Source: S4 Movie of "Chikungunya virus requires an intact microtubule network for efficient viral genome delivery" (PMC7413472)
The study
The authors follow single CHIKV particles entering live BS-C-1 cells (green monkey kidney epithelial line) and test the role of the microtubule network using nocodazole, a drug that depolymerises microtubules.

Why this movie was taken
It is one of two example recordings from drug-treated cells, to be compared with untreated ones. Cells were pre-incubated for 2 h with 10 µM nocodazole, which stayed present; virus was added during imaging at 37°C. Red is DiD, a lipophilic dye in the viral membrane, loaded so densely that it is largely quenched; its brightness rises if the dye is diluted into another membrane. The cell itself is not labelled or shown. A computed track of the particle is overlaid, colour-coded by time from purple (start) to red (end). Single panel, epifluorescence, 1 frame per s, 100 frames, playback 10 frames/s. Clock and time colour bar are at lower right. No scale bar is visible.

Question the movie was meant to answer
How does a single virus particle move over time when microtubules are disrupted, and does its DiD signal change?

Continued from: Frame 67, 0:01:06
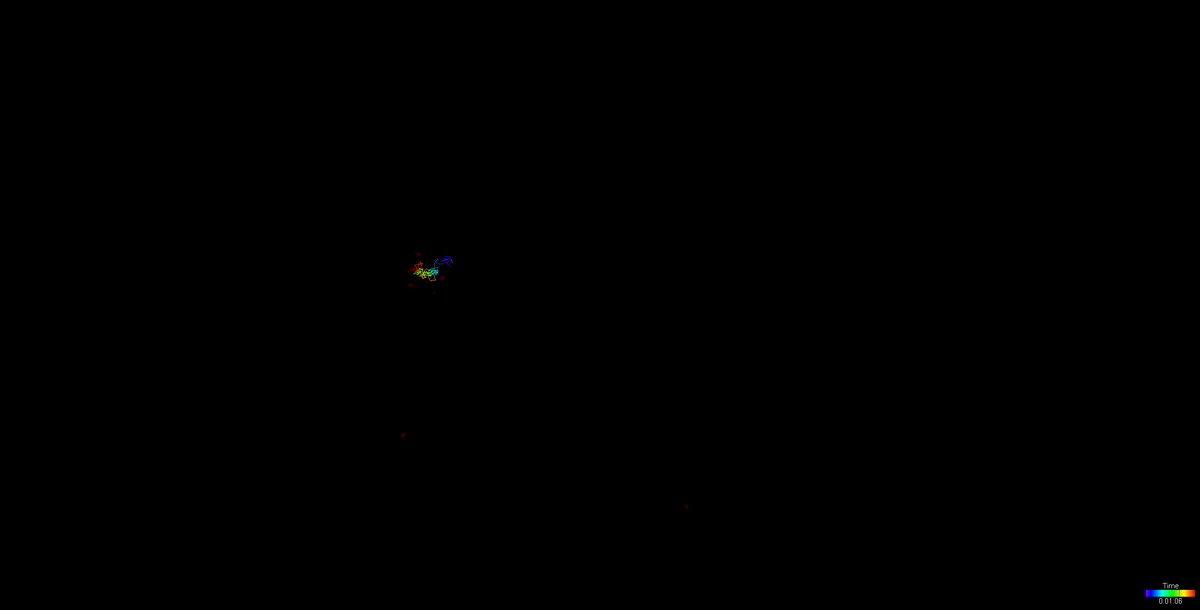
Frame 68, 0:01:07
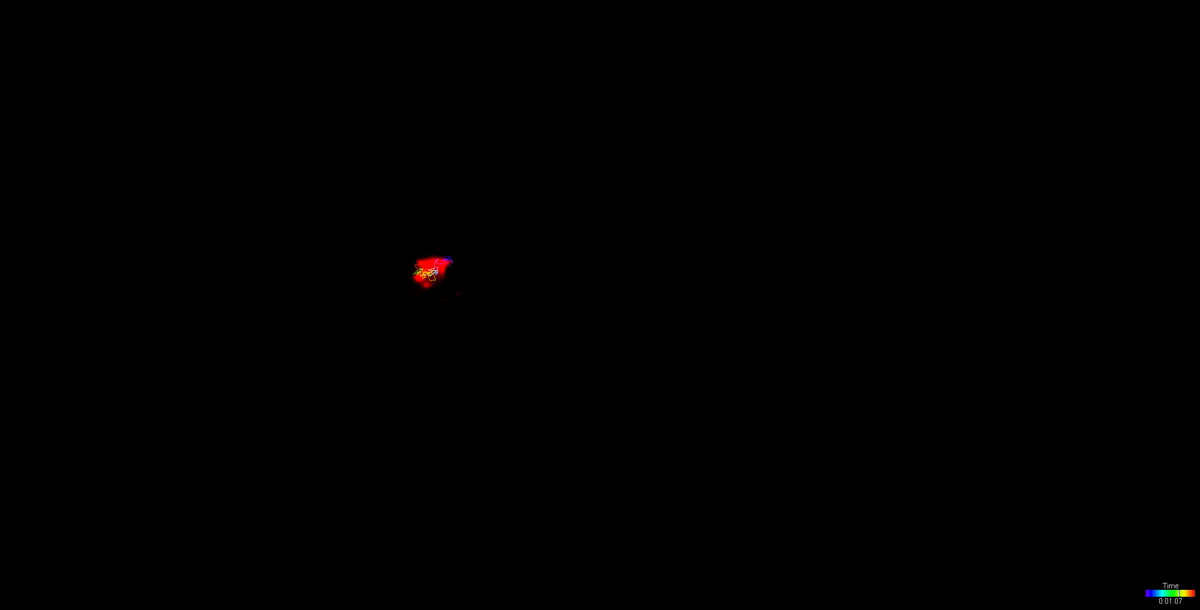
The virion is still there: its DiD signal returns within one second, from almost nothing at 66 s to a strong, saturated patch covering most of the track. The near-disappearance was therefore not bleaching, departure or breakup of the particle. A brief excursion out of focus, as membrane and cortical actin move, or unstable contrast in a weak signal remains likelier.

Fusion would also brighten DiD, but similar flashes at 52 and 63 s collapsed within a second or two, so this one counts only if it lasts. It could still be late dequenching partly hidden by such swings.

The signal now reaches back almost to the starting site, and its centre has moved toward the start by about a third of a spot width, more than it usually shifts in a second. The particle has probably stepped partway back from the far side of the tangle, where it had been since the 40s. A small step with a loss and return of signal could be one movement in depth and sideways together, but a single lopsided patch is not enough to prove it, and nothing suggests motor-driven transport. The distant specks are gone again, consistent with noise.

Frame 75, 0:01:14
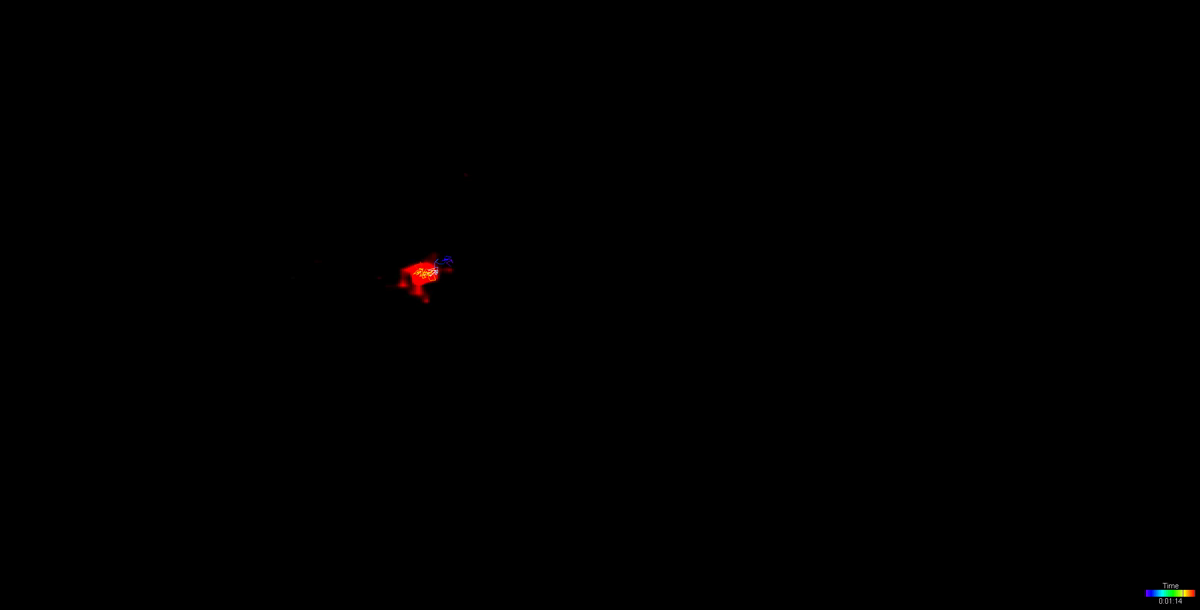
The virion's DiD signal now stays strong: every second from 67 to 74 s keeps a bright core over the tangled track, whereas the flashes at 52 and 63 s failed within a second or two. This is a real change of state, the first run of steadily bright seconds since the hop at about 16 s. It is not good evidence of fusion, however, because the signal has only regained the level it had in the first 16 seconds. A quenched virion returning to focus explains that more simply than dye diluting into an endosomal membrane, although saturation hides any modest dequenching. The recovery also shows that the dimmer period was not bleaching.

The virion remains local. Its signal reaches close to the start at 67 and 69 s, then by 74 s is centred on the tangle with ragged extensions away from the start. The step back at 67 s was therefore lasting for some seconds and then gave way to slow outward creep, probably with membrane and cortical actin movement, but there is no motor-like run. The extensions come and go, so they do not show an endosome tubulating or a virion breaking up.

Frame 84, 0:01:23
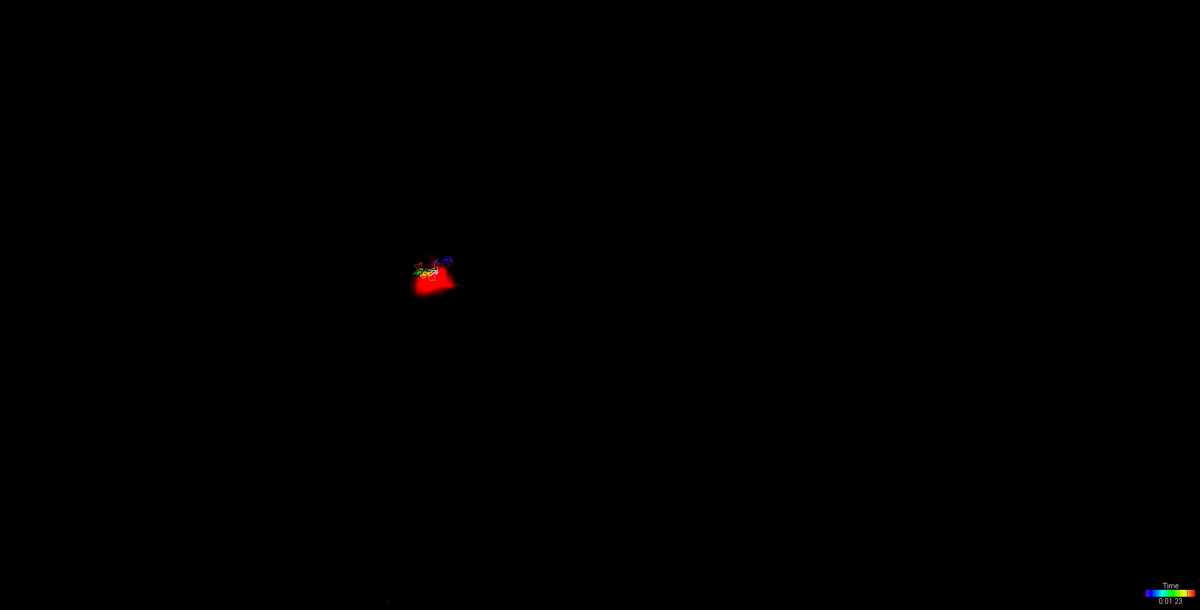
The virion remains local and its DiD signal stays at the recovered level. It is bright in every second, fullest at 76 and 79 s, more ragged at 78 s, thinner and broken at 82 s, then strong and smooth-edged again at 83 s, but it never falls back to the dim patches of the 50s. The average is unchanged since 67 s and no higher than in the first 16 seconds, so the particle is better read as a quenched virion held near focus than as one whose dye has diluted into an endosome. A dip like that at 82 s also fits poorly with dye already spread in a membrane, though saturation could still hide a modest dequenching.

Between 80 and 83 s the signal slides to one side of the tangle, where the computed track makes a small late loop. The particle or its vesicle has therefore probably taken a short sideways excursion, about a third of a spot width, perhaps moved by membrane and cortical actin. The tail-like extensions near 77 s do not persist, so they are no evidence of endosome tubulation, and no motor-driven run appears.

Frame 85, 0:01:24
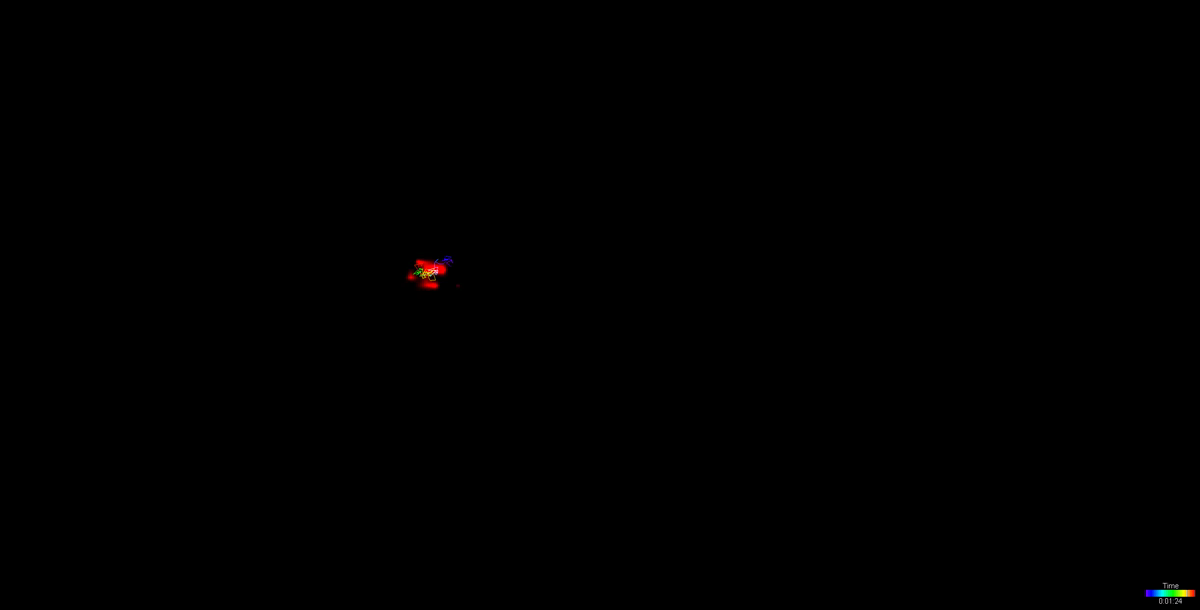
The virion's sideways excursion ends: within one second its DiD signal is back over the tangled track, with the strongest part on the side nearer the start and weaker patches around it. So quick a return fits a particle or vesicle jostled by membrane and cortical actin and pulled or diffusing back, with no net progress, although the weak signal and stretched contrast exaggerate both the shift and its reversal.

DiD also loses the solid, smooth-edged core of 83 s and breaks into separate lobes, the dimmest second since 66 s. Dye diluted into an endosomal membrane should not dim like this in a second, so the steadier brightness since 67 s is unlikely to have been fusion, although a modest dequenching beneath the swings cannot be excluded. The lobes do not show that the virion split or that an endosome divided, because similar patterns have merged again within a second or two. No directed run appears.

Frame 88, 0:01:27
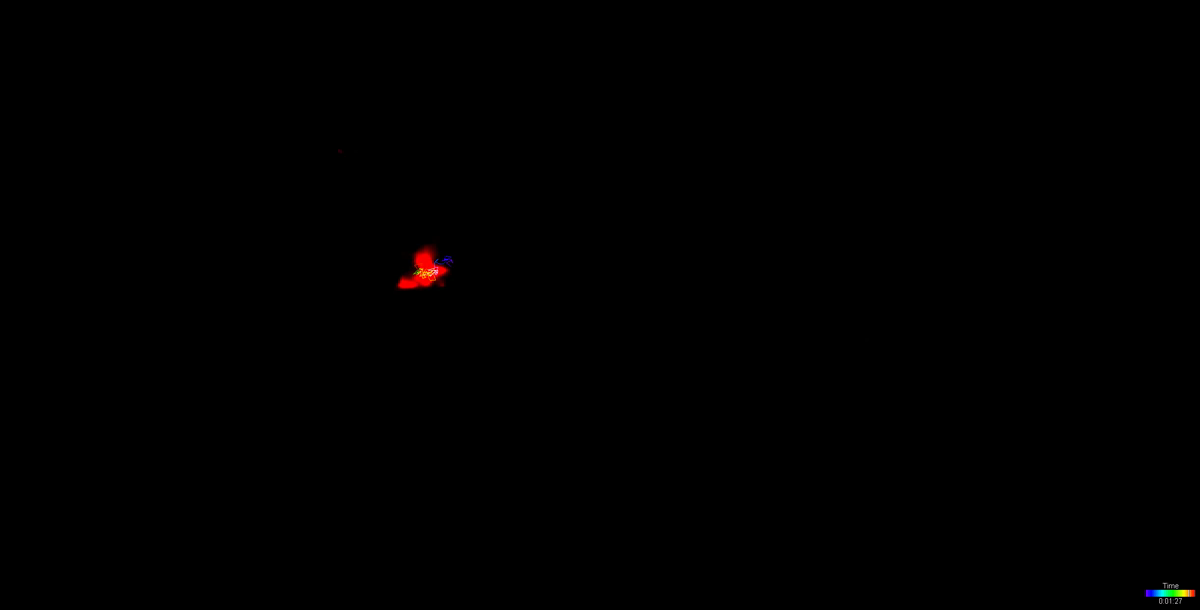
The virion stays local, and its DiD signal recovers again. The lobes of 84 s fill in over the tangled track by 85 s, form a solid oval at 86 s, then break into a broad, still saturated three-lobed patch at 87 s. Such a rebound could be refocusing of the particle or its vesicle as membrane and cortical actin move. It brings the signal back to the range held since 67 s, which was also that of the first 16 seconds, so this does not report fusion, although saturation still hides how much DiD rose.

On the side away from the start, a faint patch at 85 s is brighter at 86 s and joins the main signal at 87 s. A neighbouring vesicle or second virion is conceivable, but similar extensions have come and gone, so this does not show fission or dye transfer.

A distant speck at 86 and 87 s, slightly displaced, could be noise or a drifting virion. Its presence in bright frames weakens my earlier link between specks and dim ones.

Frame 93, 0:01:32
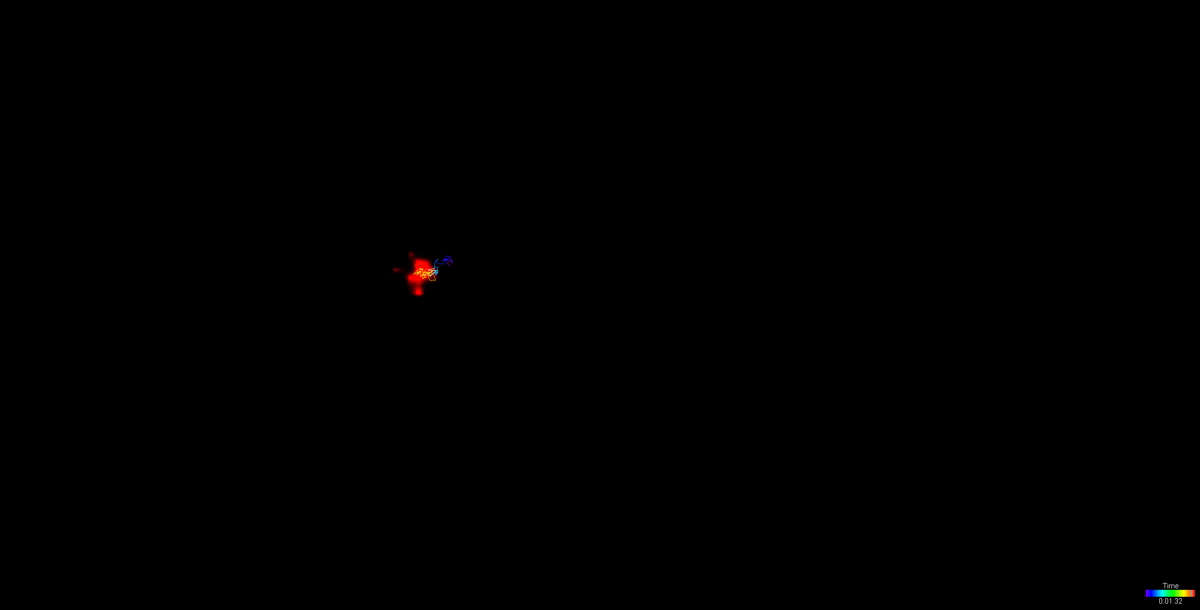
The virion stays local through these five seconds, and its DiD signal keeps swinging around the level held since 67 s. It is strong over the tangle at 88 and 89 s, ragged and weaker at 90 s, solid again at 91 s and smaller and lobed by 92 s. The strongest of these seconds is no brighter than the virion was near the start of the recording, and dye diluted into an endosomal membrane should hold steadier, so fusion is still not shown. The signal is now rarely lost altogether, which probably means the particle sits closer to focus, though a modest dequenching beneath the swings remains possible.

The patch away from the start separates at 88 s, merges at 89 s, fades by 90 s and is gone from that place by 92 s, making a stable neighbouring vesicle or second virion unlikely. The signal reaches toward the start at 88 s and away from it at 89 s, which is local jitter, with no motor-driven run.

Distant specks at 88 and 89 s lie in different places and none is seen afterwards, so they are probably noise, although freely diffusing virions could also jump that far.

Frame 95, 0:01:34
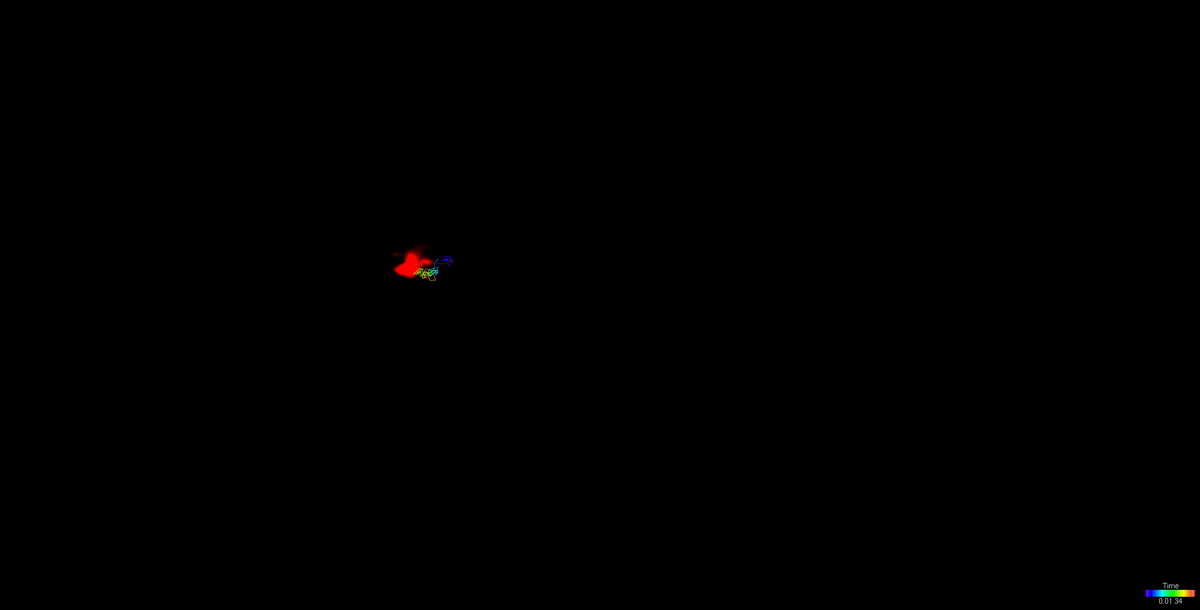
The virion's DiD signal recovers at 93 s and then swings to the edge of its tangled path. The ragged lobes of 92 s fill into a broad bright patch over the tangle at 93 s. By 94 s the solid core lies mostly beyond the tangle's far side, leaving much of the track uncovered. This could be a short step, with the particle or its vesicle nudged by membrane and cortical actin. The displacement is a little under half a spot width, toward the place where the last loop of the computed track lies, so a real small step is plausible. One frame cannot establish it, however, and the swing at 83 s reversed within a second. It is neither an escape from the local area nor a motor-driven run.

DiD is already weaker at 94 s than at 93 s, so the brightening does not hold. Refocusing or noise explains it as well as dequenching, and fusion remains unproven.

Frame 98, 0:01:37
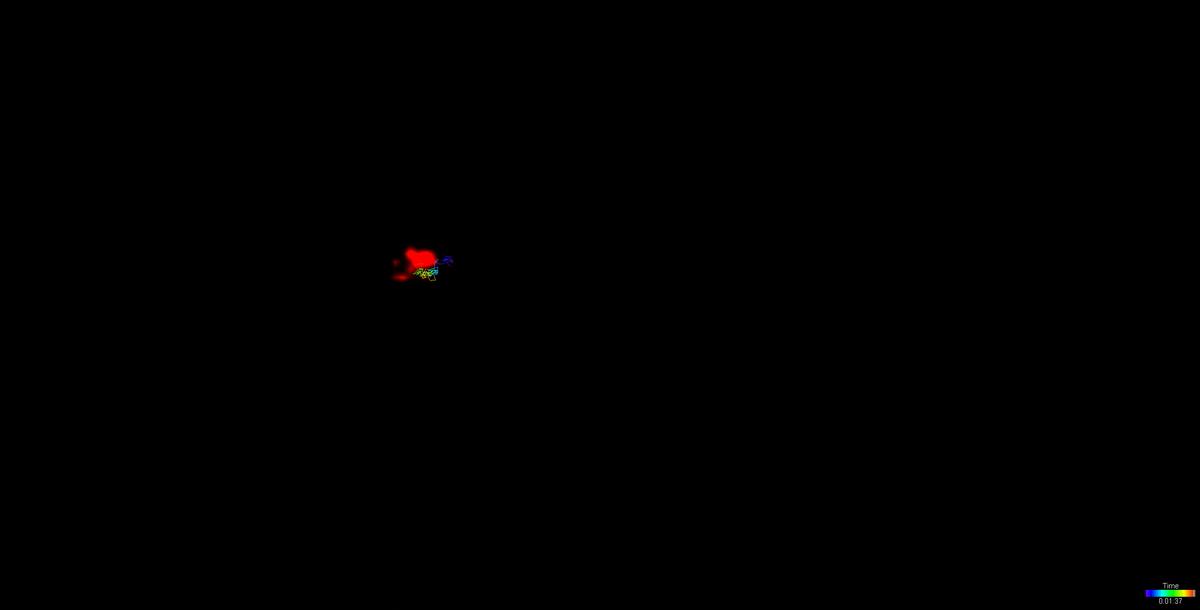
The virion has probably made a small lasting step: since 94 s its DiD signal has lain beside the tangle, over and around the small loop near the end of the computed path, and at 95, 96 and 97 s it has not returned to the tangle itself. The core at 97 s lies a little nearer the start than at 94 s but is still displaced to that side. A step of about a third of a spot width fits a particle or vesicle moved with membrane and cortical actin, or diffusing locally. No directed run appears as the recording nears its end.

DiD fades within one second to a weak patch at 95 s, returns at 96 s as lobes around the loop, and by 97 s has a strong core. The drop at 95 s weakens my suggestion at 92 s that a modest dequenching might explain why the signal was rarely lost. DiD diluted into an endosomal membrane should not dim and recover this quickly, so focus changes or noise remain likelier, with fusion unproven. The separate patches away from the start at 97 s are too brief to show vesicle fission or a second virion.

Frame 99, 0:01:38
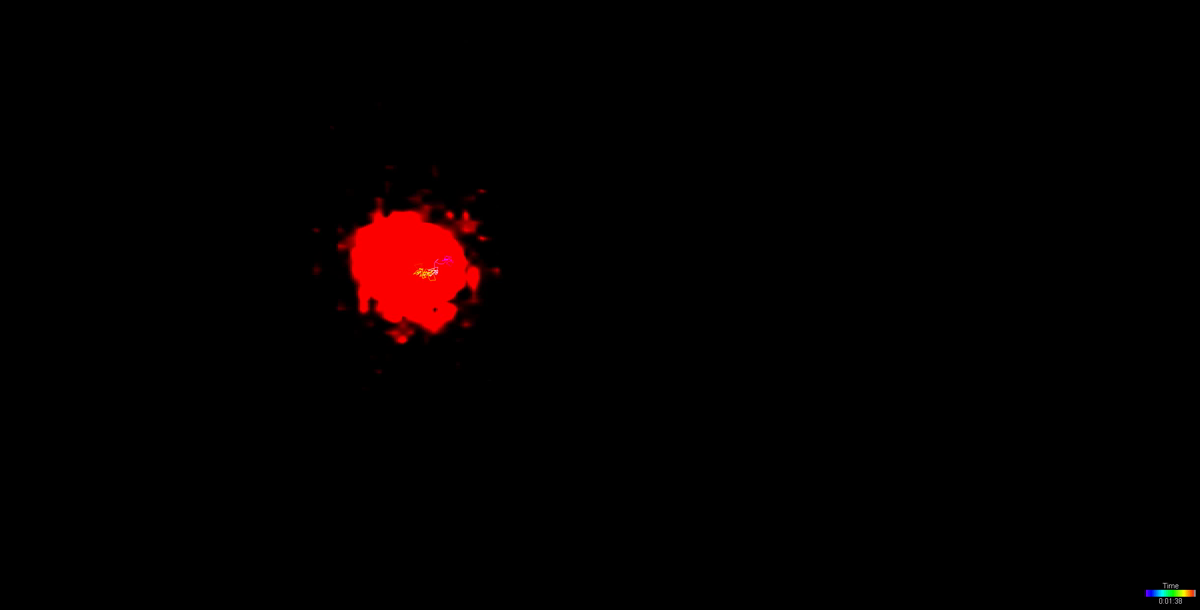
The virion has most likely just fused: within one second its DiD signal jumps from a small lobed patch to a saturated, nearly round spot about four times wider, centred close to where the core lay at 97 s. This far exceeds every earlier swing, and is what dequenching should look like when E1 joins the viral envelope to a membrane, probably that of an acidified endosome, and crowded DiD dilutes into it. The spot's width reflects brightness, blur and saturation, so it does not measure the endosome or how far dye has spread.

The earlier flashes, including 52 s, now look like fluctuations of a still-quenched, unfused particle.

The virion reached this point after confined wandering with no long directed run, so fusion apparently does not require microtubule transport here. Hemifusion would look the same, capsid release is not shown, and a bright clump arriving remains possible because persistence is untested so near the recording's end.

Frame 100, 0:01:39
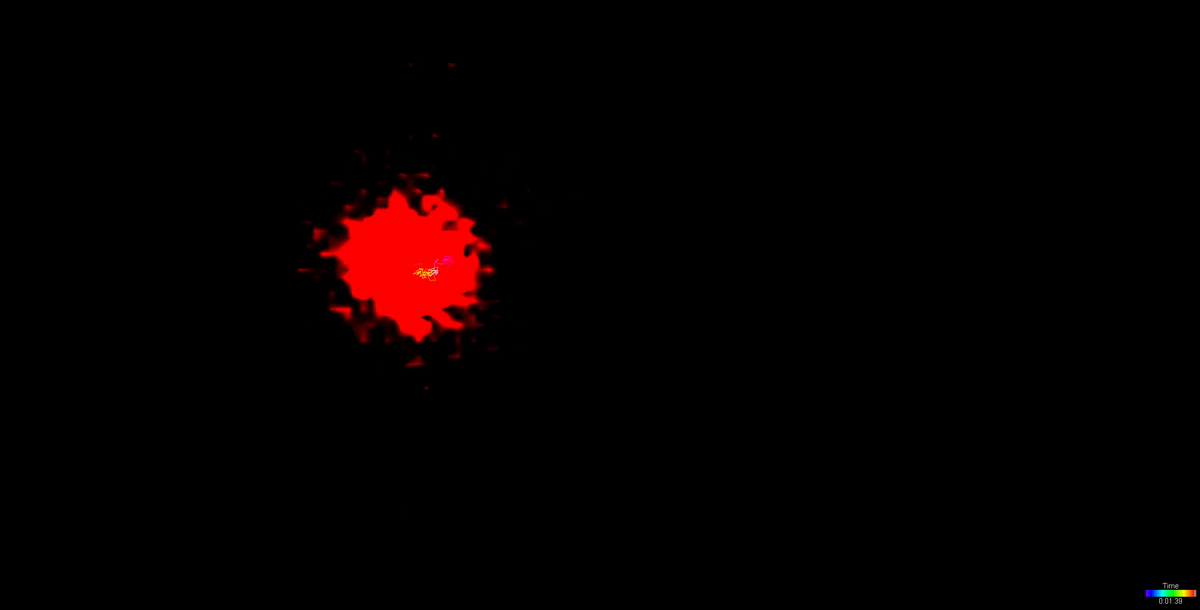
The virion's DiD signal survives its first persistence check: one second after the jump, the spot is still saturated and slightly broader, with its centre essentially unmoved. That strengthens fusion as the explanation, because dye diluted into an endosomal membrane should stay bright, while the earlier, much smaller flashes often collapsed this quickly. The slight broadening could mean that dequenching is still progressing as DiD spreads, but saturation hides the true intensity. The edge is now more ragged, which probably reflects noise at the display threshold and not endosome tubules or dye escaping.

The centre lies near the far end of the tangled path, away from the start, so the particle probably brightened within or at the edge of its cage, with no motor-driven run beforehand. With microtubules presumably depolymerised, local wandering was apparently enough to reach a fusion-competent compartment. Two bright seconds, as the recording ends, cannot fully exclude a bright clump arriving, and neither complete fusion nor capsid release is shown.

